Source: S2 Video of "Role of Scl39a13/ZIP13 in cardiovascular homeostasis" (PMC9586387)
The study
The authors ask what the zinc transporter ZIP13 does in the heart, using mice that lack the Zip13 gene (knockout, KO). They study cultured heart muscle cells as well as the hearts of living mice, with and without the cardiotoxic drug doxorubicin.

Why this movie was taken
It records the shape and beating of primary neonatal cardiomyocytes from Zip13-KO mice, as the counterpart of S1 Video, which shows cells from wild-type mice. Hearts were taken at postnatal day 3, dissociated with enzymes and plated in 24-well plates; beating was observed after 3–4 days of culture. No drug treatment is mentioned for this movie. It is a single-panel, greyscale phase-contrast movie without fluorescent markers; the methods give a Keyence microscope with a 10x objective. Beating was measured in ImageJ from brightness changes over time at the edges of cardiomyocytes. The frames shown carry no clock or scale bar, and the frame interval is not stated.

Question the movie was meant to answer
What do cultured cardiomyocytes lacking ZIP13 look like, do they beat, and if so, with what rhythm?

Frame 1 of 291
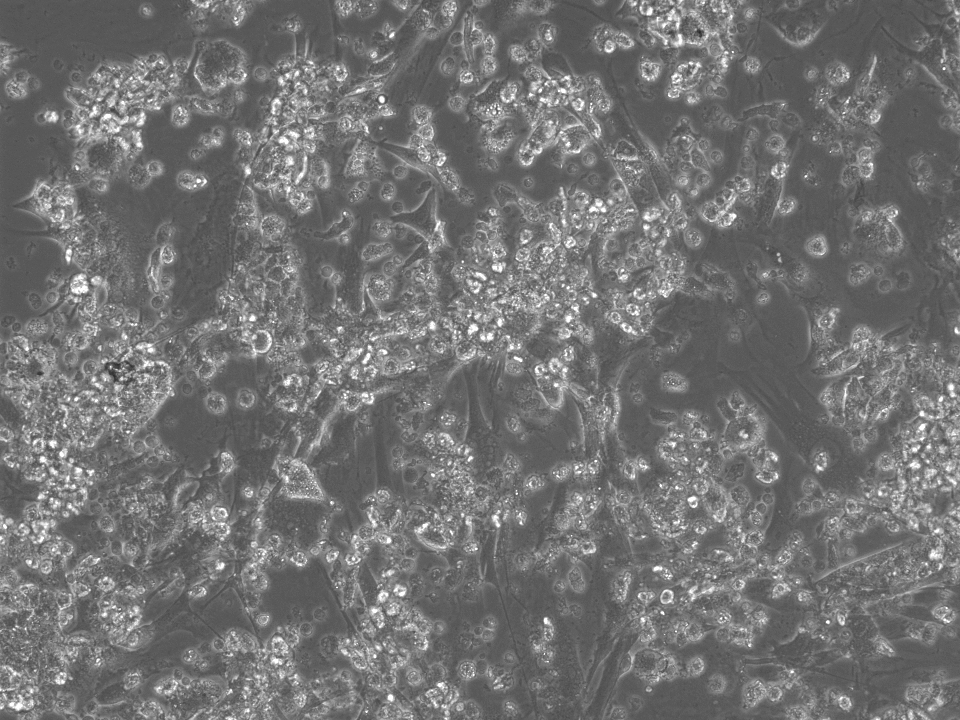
These are heart muscle cells from three-day-old mice lacking ZIP13, freed by enzymes and left to re-attach for three to four days. Neonatal cardiomyocytes normally beat on their own in culture: membrane currents depolarise the cell, calcium enters and triggers further release from the sarcoplasmic reticulum, sarcomeres shorten, and calcium is pumped away again. Gap junctions pass the impulse to neighbours, so connected patches can contract as one. ZIP13 is known from other cells to move zinc out of intracellular stores, and zinc affects calcium-handling proteins, so its loss could plausibly disturb this rhythm; the movie asks whether it does.

The culture has re-attached unevenly. Granular, phase-bright cells have gathered into dense clumps and cords, some linked by bridges of elongated cells, while thin, flat cells, probably fibroblasts that survived the isolation, spread across the gaps between them. Many small rounded cells lie singly or on the clumps; they may be poorly attached, dying or blood-derived, and phase contrast cannot separate these. Without a wild-type field beside it, this patchiness cannot be credited to the missing transporter. A single frame also cannot show beating; contraction would appear as repeated shortening of cell edges and tugging on attached neighbours.

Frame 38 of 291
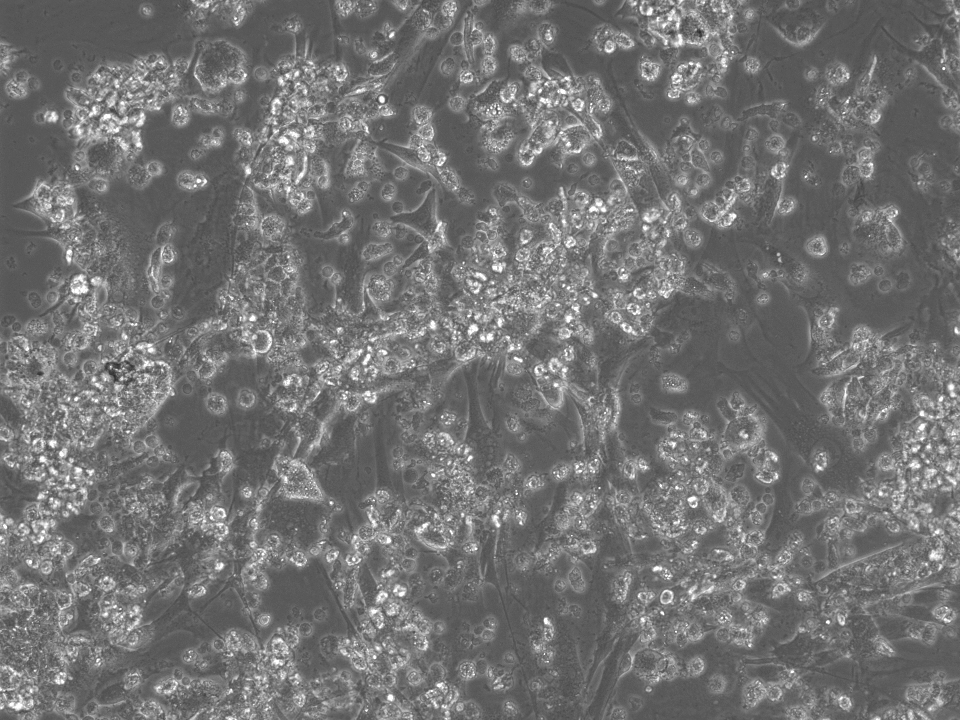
These ZIP13-deficient cells are beating, quickly and repeatedly. The small cluster of bright rounded cells beside the wedge-shaped group contracts about a dozen times over this interval, roughly once every three frames, and is contracted again in the current frame. Each twitch appears within about one frame and is released over the next one or two, as expected when a calcium rise shortens the sarcomeres and pumping lets them lengthen. Migration or spreading would not return to its starting place every time.

The wedge moves in step with the cluster but less than half as far, and in the same direction. Both are drawn toward a spot among thin, flat cells on the far side of the cluster, where cells from several sides converge. The strongest muscle is therefore probably in or under that flat patch, with the bright cells riding on it. The central cord and the strand joining its far end shorten at nearly the same moments, so much of the field shares one beat, probably through gap junctions. Many clumps stay still, and a separate clump across the cord from the wedge twitches only three times.

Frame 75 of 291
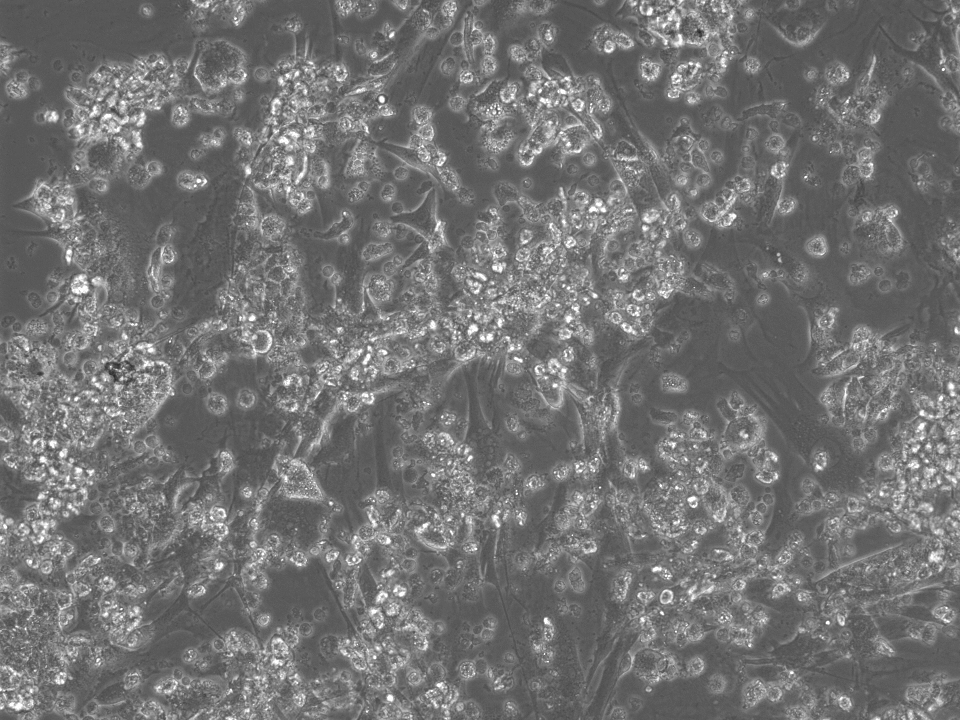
The ZIP13-deficient network keeps beating, and its rhythm is uneven. The cluster, the wedge and the granular patches near them contract together about eleven times. Some beats follow the last after only two or three frames and are then followed by a five-frame rest, as around frames 45–62. After the first beat of such a run the cells only partly relax before the next pulls them in; in the long rest they lengthen fully. This resembles early beats followed by pauses. They could come from an unstable pacemaker, a second pacemaker or uneven conduction, but no voltage or calcium is recorded to choose between these, and with so few frames per beat each interval is uncertain by about one frame.

The clump across the cord from the wedge contracts four times. Each contraction comes with a network beat or one frame after it, so it may be answering only some of the network's impulses. Other clumps and many flat and rounded cells stay still, so they are uncoupled, quiescent or not muscle.

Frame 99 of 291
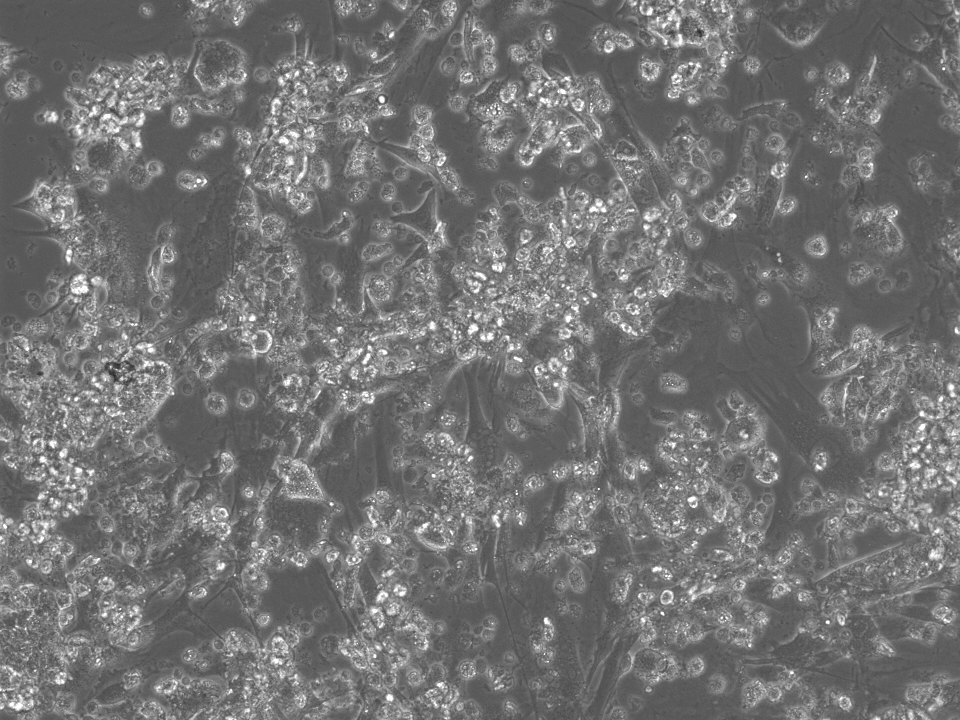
The network beats a little faster and more evenly here, with about eight contractions of the cluster spaced two or three frames apart and no long rest. The wedge, the granular patches near it and the central cord take part in nearly every one, although one early twitch near frame 81 is about half the usual size. A weaker beat so soon after the last would fit muscle whose calcium release had not fully recovered, but that is a guess, since a peak can also fall between frames. The cluster and wedge are relaxed at the current frame, back at their resting place.

The separate clump across the cord contracts only once in this time, near frame 84, and then rests while the network goes on beating. It is therefore able to contract but is not recruited each time. A poorly conducting link, for instance through fibroblasts, would explain this; in engineered cultures such links slow conduction and let synchrony lapse (PMC3123623). A long refractory period or a separate slow pacemaker would also fit.

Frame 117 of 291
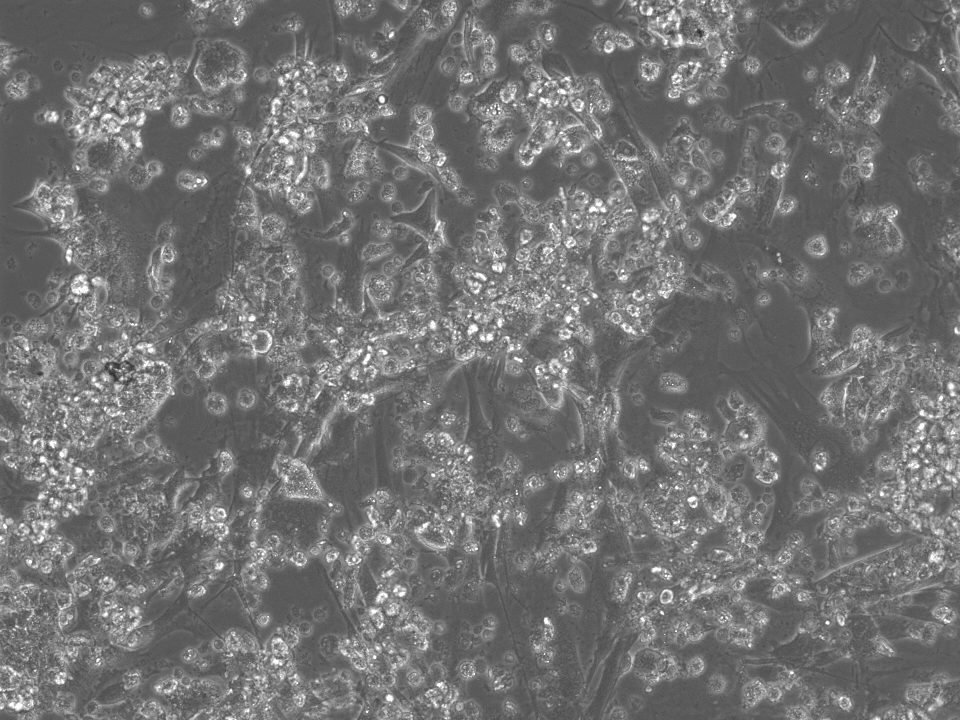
The network continues to contract throughout this interval, with about six beats of the cluster and wedge three or four frames apart, the last of them in the current frame. The tissue is not resting; it looks still only when frames catch it in similar phases.

Coupling between its two ends is close but not complete. Around frame 105 the far end of the central cord and the strand joined to it twitch once while the cluster and wedge stay relaxed, and at the next beat the two ends contract together again. An impulse that arises at the far end, or reaches it, has probably failed to pass along the cord, and passive pulling cannot explain a beat that one end does not share. The clump across the cord, silent since its single earlier twitch, contracts twice, each time about one frame after the cluster. That short lag fits slow conduction from the network, but frames this sparse cannot measure it.

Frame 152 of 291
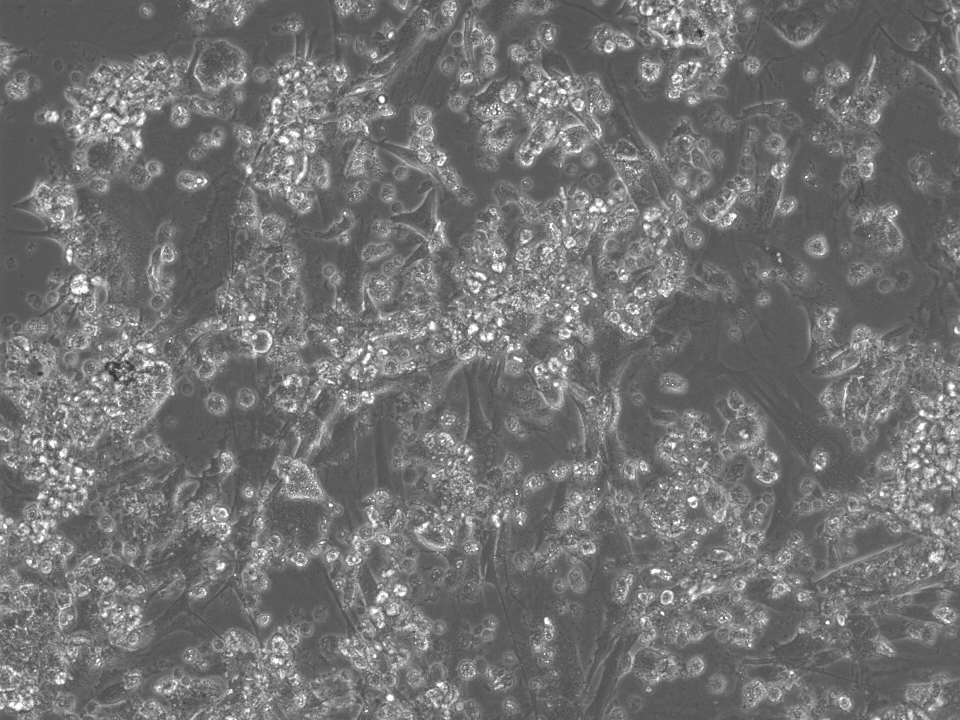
The network settles into a steadier run of about nine contractions, mostly alternating between three and four frames apart, which at this sampling is close to an even rhythm. The cluster, the wedge, the cord and the strand at its far end contract together and relax fully between beats. The current frame catches the cluster and wedge between contractions.

More of the field follows the beat than before. The clump across the cord contracts four times, each with a cluster contraction or one frame later, and a patch beside long cells at the edge of the field contracts with nearly every network beat, where earlier it skipped or gave only slight twitches about half the time. Steadier pacing may give weakly coupled muscle time to recover and follow, though that is a guess, and twitches in this edge patch are so brief that some earlier ones may have fallen between frames. Many clumps and rounded cells still do not move.

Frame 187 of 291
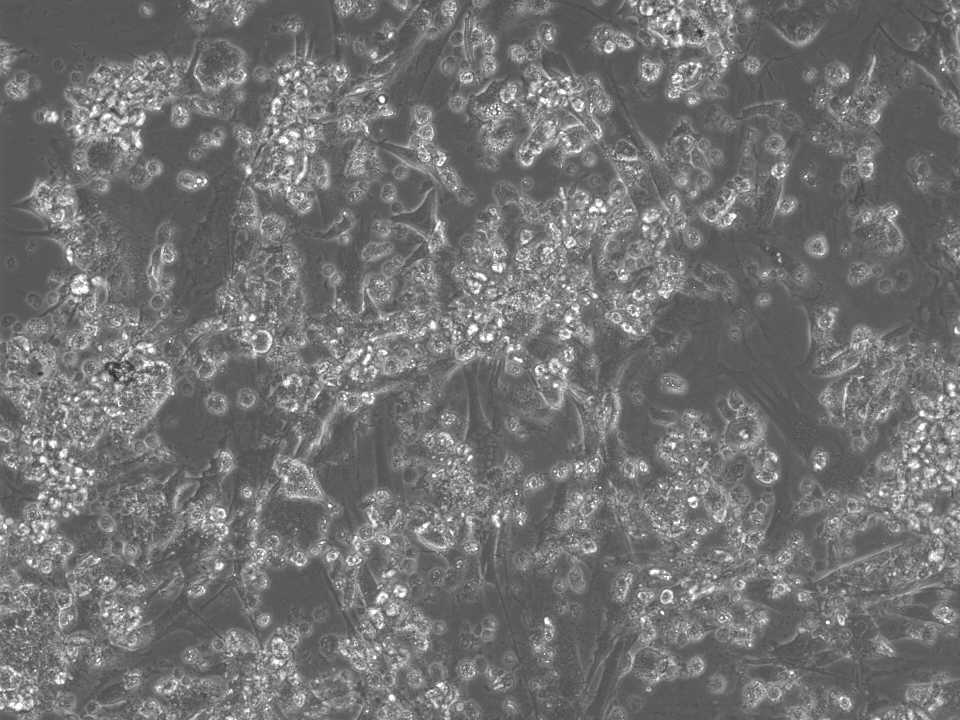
The ZIP13-deficient network beats about eleven times, usually three frames apart with one longer rest near frame 168, and is contracted in the current frame. The wedge and the cluster do move together on each beat. The pull still runs from the wedge past the cluster toward the flat patch beyond it, and other granular patches shorten toward centres of their own at the same moment. One muscle dragging the rest would give a single centre, so several patches of muscle are being triggered nearly at once, probably through electrical coupling.

The edge patch now joins most network beats, while the clump across the cord responds to only three. A bright rounded cell lying between clumps slides slowly a fraction of its width over this interval without coming back with each beat. It is probably loosely attached and drifting, and shows what non-contractile movement looks like beside the twitches.

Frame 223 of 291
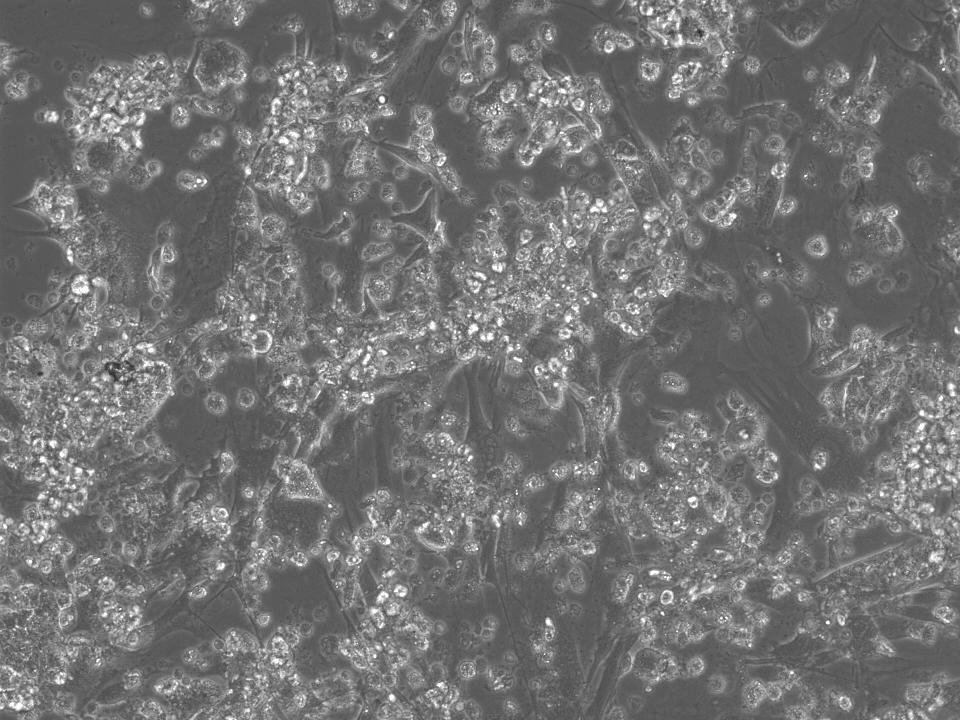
The network contracts about ten times in this interval, and the uneven pattern returns. Around frames 199–218 beats come in close pairs or short runs, two or three frames apart, with rests of about five frames between them. After the first beat of a run the cells relax only partly before contracting again, then lengthen fully during the rest. Such grouping could come from an early extra impulse followed by a recovery pause, but only movement is seen, so its electrical origin is unknown. The cluster and wedge are mostly relaxed in the current frame.

The two ends of the network differ once more: near frame 214 the far end of the cord gives a small extra twitch that the cluster and wedge do not share. The patch at the edge of the field now contracts with about every beat, and the clump across the cord contracts four times, each with a network beat or a frame behind it. Full relaxation in the rests argues against sustained contracture.

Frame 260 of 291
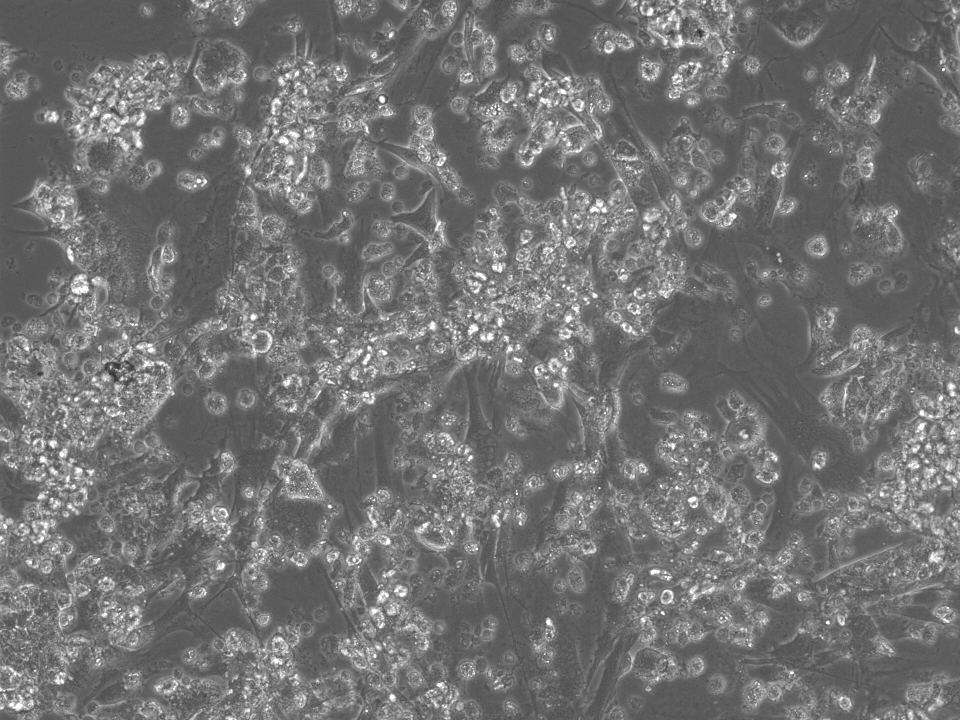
The network is still beating vigorously, with about eleven contractions of the cluster and wedge spaced three or four frames apart, and no long rest until the end of the interval. Each twitch keeps about the same size as earlier ones and is fully released, so there is no sign of fatigue or contracture. That would fit calcium being cleared between beats, though calcium is not measured here.

The two ends are out of step in the current frame. The far end of the cord and the strand attached to it have just contracted, while the cluster and wedge, which beat with them shortly before, lie relaxed. The impulse has probably been blocked along the cord or arisen at the far end, as the occasional extra twitches there suggested before. The clump across the cord contracts only twice and is then quiet, even though the patch at the field's edge follows almost every beat.

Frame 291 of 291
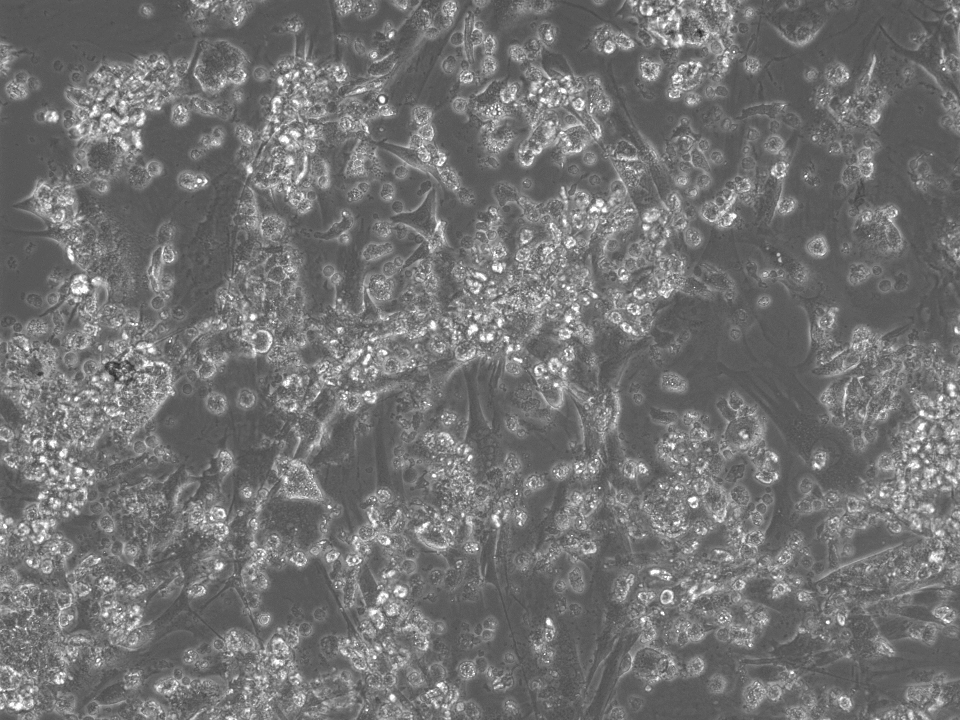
The ZIP13-deficient network beats to the end of the movie, with about nine more contractions, and the cluster and wedge are contracted in the last frame. Intervals again vary between three and five frames. The wedge follows every beat, moving less than half as far as the cluster and in the same direction, toward the flat patch beyond the cluster. That patch is therefore still the likeliest force generator nearby, and the bright rounded cells are probably its passengers.

The clump across the cord, silent for more than thirty frames, contracts three times, about seven frames apart, or about every second network beat, and always with the network or one frame after it. It probably receives the shared impulse through a link that often fails. The largest clumps beyond the cord's ends stay still. The rhythm can be counted in frames, but a beat rate in seconds needs the frame interval, which is not given.

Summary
Neonatal cardiomyocytes beat by turning membrane depolarisation into a calcium rise, sarcomere shortening and relaxation, and gap junctions can spread the beat. This ZIP13-deficient culture had re-attached as granular clumps and cords, linked by elongated cells, with thin flat cells and many rounded cells between them. That architecture held from frame 1 to frame 291, without lasting contracture; only a few rounded cells drifted slowly.

The culture beats throughout. The cluster beside the wedge-shaped group contracts about 87 times, on average once every 3.4 frames, and the wedge, nearby patches, the central cord and the strand at its far end contract with it on nearly every beat. About a quarter of the textured tissue moves visibly with this shared beat. Near the wedge the pull converges on thin, flat cells beyond the cluster, so some of the flat tissue is probably muscle and the bright rounded cells its passengers. A clump across the cord beats only 26 times, always with the network or one frame later. A patch at the field's edge skips many beats before about frame 117 and then follows nearly all. Many other clumps never move.

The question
The movie shows that cardiomyocytes lacking ZIP13 attach, beat and are largely coupled. Their rhythm is fast and uneven: cluster intervals range from two to five frames and vary by about 25% of the mean, where sampling alone would give about 14%. A patch in one corner beats 84 times with no unevenness beyond sampling. In the wild-type companion, S1 Video, also 291 frames long, several separate patches beat 63 times each, in step, once every 4.6 frames, with variation (about 11%) that sampling alone explains. If both movies share a frame interval, which is not stated, the knockout field beats about 40% faster and less regularly. Wild-type cells are similarly clumped and surrounded by rounded cells, so the patchy look is not peculiar to the knockout. One field of each genotype cannot show that ZIP13 loss causes the difference; plating density and fibroblast content could too. Beats per second cannot be given.

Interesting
1. The network's beats come in uneven runs, with two- or three-frame intervals followed by five-frame rests (frames 45–62 and 199–218). Zinc can itself open the cardiac calcium-release channel RyR2 (PMC4498093), so disturbed zinc handling could plausibly unsettle pacing, but competing pacemakers or patchy conduction would look the same. Confidence in the unevenness is good, in the cause low. Faster movies with calcium and zinc indicators, in several littermate wild-type and knockout cultures and after re-expressing ZIP13, would test this.

2. The impulse does not reach all muscle each time. The clump across the cord answers about one network beat in three, and the cord's far end gives occasional extra twitches that the cluster does not share (frames 105 and 259). Fibroblast links slow conduction and can let synchrony lapse (PMC3123623). Confidence in the missed responses is good for the clump and moderate for the cord, in the cause low. Voltage mapping with connexin 43, troponin and vimentin staining would show where conduction fails.

3. The strongest pull centres on flat cells, while large granular clumps stay still. The clumps may be dead, non-muscle or uncoupled. Confidence in the movement is high, in cell identity low. Troponin and viability staining of the same field would settle it.

